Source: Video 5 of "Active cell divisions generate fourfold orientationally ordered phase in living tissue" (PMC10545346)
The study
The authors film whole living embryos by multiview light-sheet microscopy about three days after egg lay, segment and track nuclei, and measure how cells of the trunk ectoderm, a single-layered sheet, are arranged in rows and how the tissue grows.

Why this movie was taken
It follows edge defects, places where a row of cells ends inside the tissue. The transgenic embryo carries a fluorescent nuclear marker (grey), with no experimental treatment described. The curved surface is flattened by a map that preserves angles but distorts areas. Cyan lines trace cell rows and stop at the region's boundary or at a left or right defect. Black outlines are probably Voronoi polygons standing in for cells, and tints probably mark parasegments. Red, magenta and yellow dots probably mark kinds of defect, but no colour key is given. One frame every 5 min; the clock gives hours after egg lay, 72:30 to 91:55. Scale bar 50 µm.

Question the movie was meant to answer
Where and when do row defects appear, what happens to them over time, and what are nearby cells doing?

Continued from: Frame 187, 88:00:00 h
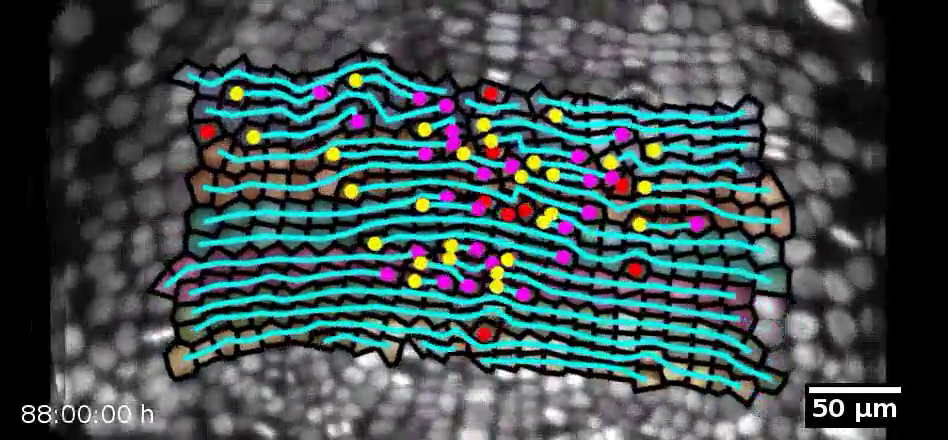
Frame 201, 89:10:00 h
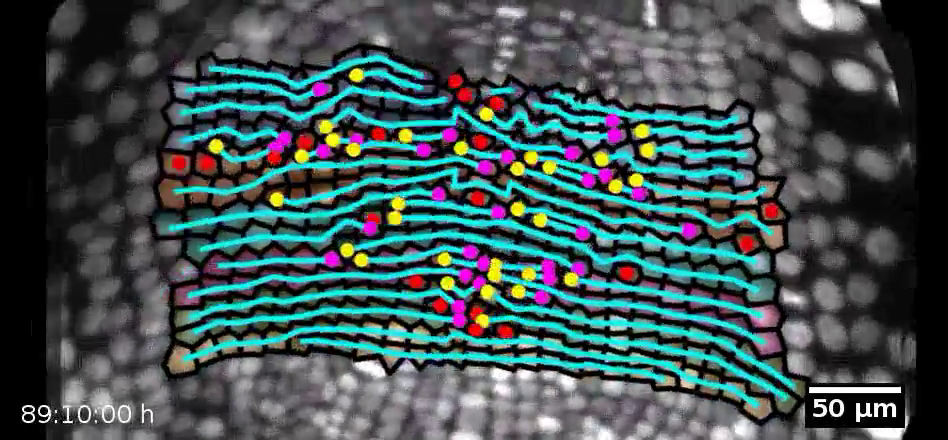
The second division round is now directly visible in the second band, confirming what had been inferred there. On one flank, an edge cell carries bright, flattened chromatin at 88:25; by 88:35 two cells are stacked across the row, one carrying it and the other isolated. A cell in the band's other row brightens at 88:45 and by 89:10 has likewise been replaced, leaving a daughter stranded beyond the internal row end. Because division does not progress strictly cell by cell, daughters wait unpartnered until neighbours divide.

The opposite flank shows how this can resolve: an isolated second-band cell at 88:35 is paired by 89:00 and joined to the extra row by 89:10, carrying its end roughly 40 µm outward. More short rows gather there along the first-second boundary.

Near the midline, isolated cells multiply in the fifth band from 88:45, probably starting its second round, though no mitosis is resolved. Marked cells rise from about 60 to 80. The plate beyond the fifth band separates across the row by 88:10, as predicted.

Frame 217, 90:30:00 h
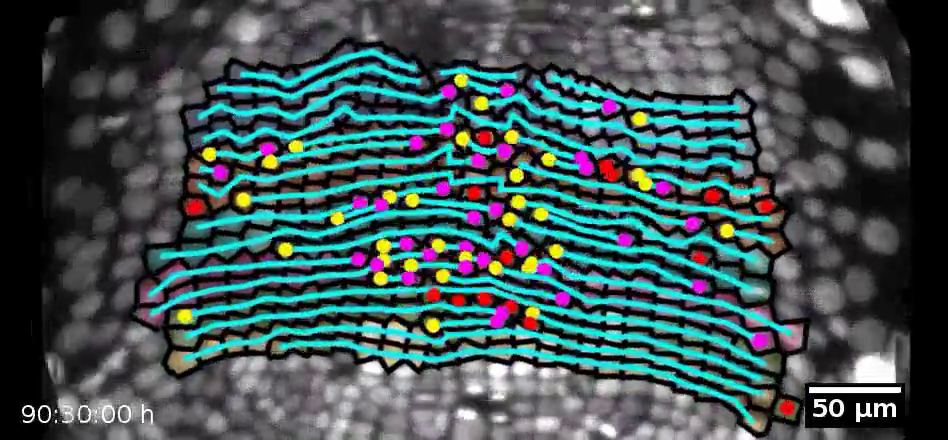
Second-round rows are assembling on the flanks of the older bands while disorder grows in the fourth and fifth. Along the first-second boundary, the lagging flank's dense cluster of short rows mostly links into long ones by 89:25. Marked cells drop from about 80 to 65, then return to about 80. So many sudden losses suggest reconnection of existing daughters, not simultaneous division.

On the opposite flank, a cell isolated near the third-fourth boundary until 89:35 is absorbed by 89:50. The extra row's end jumps about 50 µm past it, then another cell outward by 90:15. In the fourth band, short rows spread from the midline toward the lagging flank; unpartnered fifth-band cells form a string by 90:30. This fits an advancing second round, though mitosis remains unresolved there.

A narrow midline strip behaves differently: in the anterior bands, rows kink or end on both sides, and isolated cells persist. Probably midline cells divide out of step with their neighbours, so these mismatches outlast flank repair.

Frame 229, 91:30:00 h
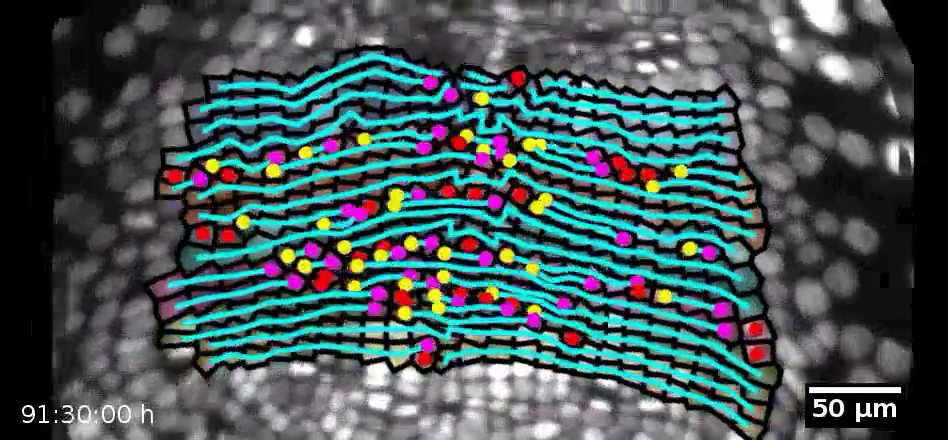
The second division round is now organising the third band's lateral rows while spreading outward through the fourth. On the leading flank, the second band's stranded edge cells join rows by 90:50. At 90:55 a third-band row end extends to the patch edge, the gap above it closes, and an isolated cell beside them gains a lateral partner that it keeps. Such coordinated repair suggests that late daughters completed the rows, though no mitosis is resolved there.

In the fourth band, the knot of short rows and isolated cells spreads about 50 µm toward the lagging flank, briefly at 90:40 and lastingly after 91:00. A new isolated cell midway along the leading flank gains partnered neighbours. The fifth band's string of unpartnered cells links into short rows by 90:40, as expected of sister cells dividing out of step, but new isolates keep appearing.

Marked cells rise from about 80 to 100. The anterior rows stay mismatched near the midline. Two fourth-band edge cells end up unpartnered, partly because the outermost cell leaves the tracked set.

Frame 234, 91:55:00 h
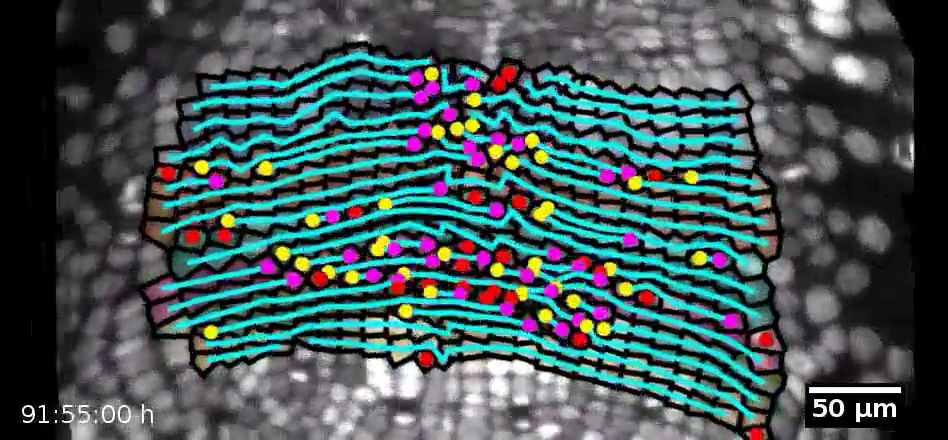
The second division round appears to spread a little farther outward through the fifth band on the leading flank, while daughters in older disordered patches link up. One fifth-band cell on that flank, isolated at 91:30, still lacks a partner at 91:55, but short rows form beside it from 91:45 and reach about 15-20 µm farther from the midline. Division out of step probably explains this, although no mitosis is resolved. On the lagging flank, the fourth-band knot holds fewer unpartnered cells. One of the two fourth-band edge cells joins a row only at 91:55, so that repair is provisional.

Marked cells stay near 100. Short rows along the second band's flanks vanish and return within minutes, so they are ambiguous neighbour assignments rather than events. The anterior rows worsen near the midline: after 91:40 mismatched ends gather in the first band and are still there at the end.

At the movie's end, flank defects have mostly proved transient, following division fronts and closing as neighbours divide, while a strip near the midline remains mismatched.

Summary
The *Parhyale* trunk ectoderm builds segments by multiplying cell rows. At 72:30 the first of four tracked bands, probably one per parasegment, already has two rows; the other three are mostly single. Cells then divide mainly across the rows, so each band doubles from near the midline outward and from older bands to newer ones, as in earlier lineage work (PMC5929908). The second band is already dividing at 72:45 and doubles by 76:15; the third runs from 75:45 to about 80:40, and the fourth from 78:05 to 85:30, with lagging fragments joining by 86:35. The fifth nearly finishes by 88:00. A second round overlaps the first and also starts near the midline: in the first band probably by 80:15, the second by 80:40, the third by 84:00 and the fourth by 85:40; in the fifth it is inferred from 88:45. By 91:55 the first band has about four rows on its flanks. Marked cells rise from seven to about 100, partly because two more bands were added to the tracked set at 80:45. Most flank defects close as neighbouring cells divide, whereas mismatches near the midline persist.

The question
The movie answers this largely. Row defects appear mainly where divided cells border undivided ones, starting near the midline of each band and moving outward in bursts. Single divisions create or shift defects at 72:40-72:45, 75:55-76:15, 78:00-78:05, 80:40-80:45, 81:45-81:55, 83:15-83:20, 84:15-84:20, 85:35-85:40 and 88:25-88:35. Nearby cells condense chromatin along the row, separate it across the row, and may leave a daughter unpartnered until neighbours divide. Fourth-band repair (83:35-87:05) shows defects disappearing. Lasting defects near the midline are clear at 91:55, but their origin is not. The overlay hides many central mitoses, some links flicker, and cells entering or leaving the tracked set can create or erase rows and defects.

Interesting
1. A strip near the midline keeps mismatched rows after the anterior flanks become orderly (91:55). Midline cells may follow a separate division programme or sort separately, but no landmark marks the midline here. I am confident of the persistence, less of the place and cause. Tracking midline lineages with a membrane marker, then ablating midline cells, would test this.

2. The two flanks are out of step in some bands: the fourth doubles to one edge by 83:35 but reaches the other about two hours later, while the second reaches both edges within about 20 minutes (75:55 and 76:15). Division order also differed between two limbs traced in different embryos (PMC5929908), so natural variation is possible, as are unequal tracking or mounting. I am moderately sure. Comparing many embryos, with cells matched by distance from the midline, would decide.

3. Division orientation stays regular although timing does not: resolved plates usually lie along the row, even when a cell divides ahead of its neighbours. Orientation may therefore be set independently of the wave, by polarity or tissue tension. I am fairly sure of the pattern, but the cause is a guess. Imaging spindles and cell shape, then delaying single cells or cutting tension by laser, would test it.

